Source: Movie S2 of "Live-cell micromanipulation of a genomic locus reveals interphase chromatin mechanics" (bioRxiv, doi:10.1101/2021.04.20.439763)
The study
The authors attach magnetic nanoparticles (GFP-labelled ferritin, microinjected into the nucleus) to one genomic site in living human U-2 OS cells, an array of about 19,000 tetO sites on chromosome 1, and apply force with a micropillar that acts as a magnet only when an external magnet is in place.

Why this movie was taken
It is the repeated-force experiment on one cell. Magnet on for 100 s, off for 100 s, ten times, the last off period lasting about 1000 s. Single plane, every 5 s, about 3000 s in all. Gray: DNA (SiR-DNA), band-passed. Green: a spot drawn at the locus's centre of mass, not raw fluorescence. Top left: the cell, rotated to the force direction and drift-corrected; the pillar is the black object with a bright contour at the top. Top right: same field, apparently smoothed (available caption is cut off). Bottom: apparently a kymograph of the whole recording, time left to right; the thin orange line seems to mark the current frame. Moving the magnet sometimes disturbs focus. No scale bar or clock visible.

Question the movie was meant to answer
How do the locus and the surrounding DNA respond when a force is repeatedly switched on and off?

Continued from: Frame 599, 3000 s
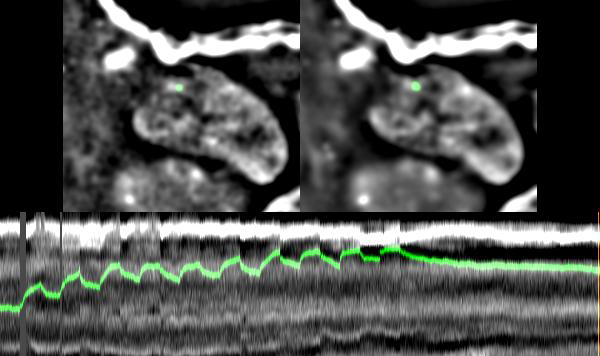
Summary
Interphase chromatin in this nucleus behaves as a viscoelastic polymer: its own chain and its neighbours restrain the tetO array, yet let it move far under force. The locus barely moved for its first 85 s. The first pull then drew it about one-seventh of the nucleus toward the pillar by 130 s, and it recoiled about 40% of its gain after release near 200 s. Early cycles ratcheted it outward until the third to fifth pulls (about 500 to 1000 s) stopped near one peak. The sixth pull passed that peak by 1194 s, and the seventh reached the pillar-facing edge by 1395 s, where the eighth to tenth pulls also ended. Recoil was usually fast, then slow; reloading became much faster near the pillar, with half to three-quarters of the ninth and tenth strokes done within 5 s. After the last release near 2000 s, about 1000 s recovered roughly 35% of the total displacement. Progressive recruitment of longer chromosome 1 segments, as in a Rouse chain, probably explains the general shape, and other work reports displacement growing as roughly the square root of time (PMC12706471).

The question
The movie answers clearly for the locus and partly for the surrounding DNA. The locus yields to every pull within seconds and recoils on every release, without returning to its start (0, 1395 and 3000 s, plus the whole kymograph). It is therefore neither rigidly fixed nor simply springy. Incomplete recovery does not prove permanent rearrangement, because a Rouse chain also relaxes slowly, although an ideal one pulled with constant force would have recovered slightly over half. Deeper DNA does not jump when the magnet switches, so the fast response is local. On a slower scale, after about 900 s, chromatin in the same lobe and the far edge behind it crept toward the pillar. Measured against that chromatin, the locus recovered nearer half of its displacement. Finer DNA changes are uncertain because focus shifts with the magnet (803 and 1806 s). One cell and one plane, without a force scale, cannot separate chain tension from obstacles.

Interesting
1. The third to fifth pulls stopped at nearly the same peak, then the sixth and seventh passed it. Contacts or entanglements may have yielded, and stronger force near the pillar could contribute. Slow drift of the whole lobe accounts for roughly a third to a half of the new ground, leaving the rest to motion through chromatin. The pause is certain, its cause is not. Test by comparing measured force with a Rouse prediction across many cells, correcting for nearby chromatin, and by loosening chromatin or weakening lamina tethers.

2. A dense DNA patch appears beside the array during the third pull and stays nearly in place while the locus recoils past it. A patch at about the same place flanks the array again after the last release, with a new notch facing the pillar (2388 to 3000 s). The patch was therefore probably not simply carried along; it may be a dense domain the array reached or chromatin gathered there. Confidence is moderate for the patch and notch, low for their cause. Test with three-dimensional imaging and labelled neighbouring loci.

3. The nucleus's far edge below the locus moves toward the pillar from about 900 s, by about one-fifth of the nuclear extent near 1900 s, and remains displaced at 3000 s without following individual pulls. The envelope may be slowly remodelling under repeated load, or the cell may be reshaping its nucleus independently. Confidence in the in-plane movement is moderate, because internal DNA texture shifts with the edge in both magnet phases, but focus drift could contribute and its cause is open. Test with a lamin label, volume imaging, and magnet-cycled cells lacking ferritin at the locus.

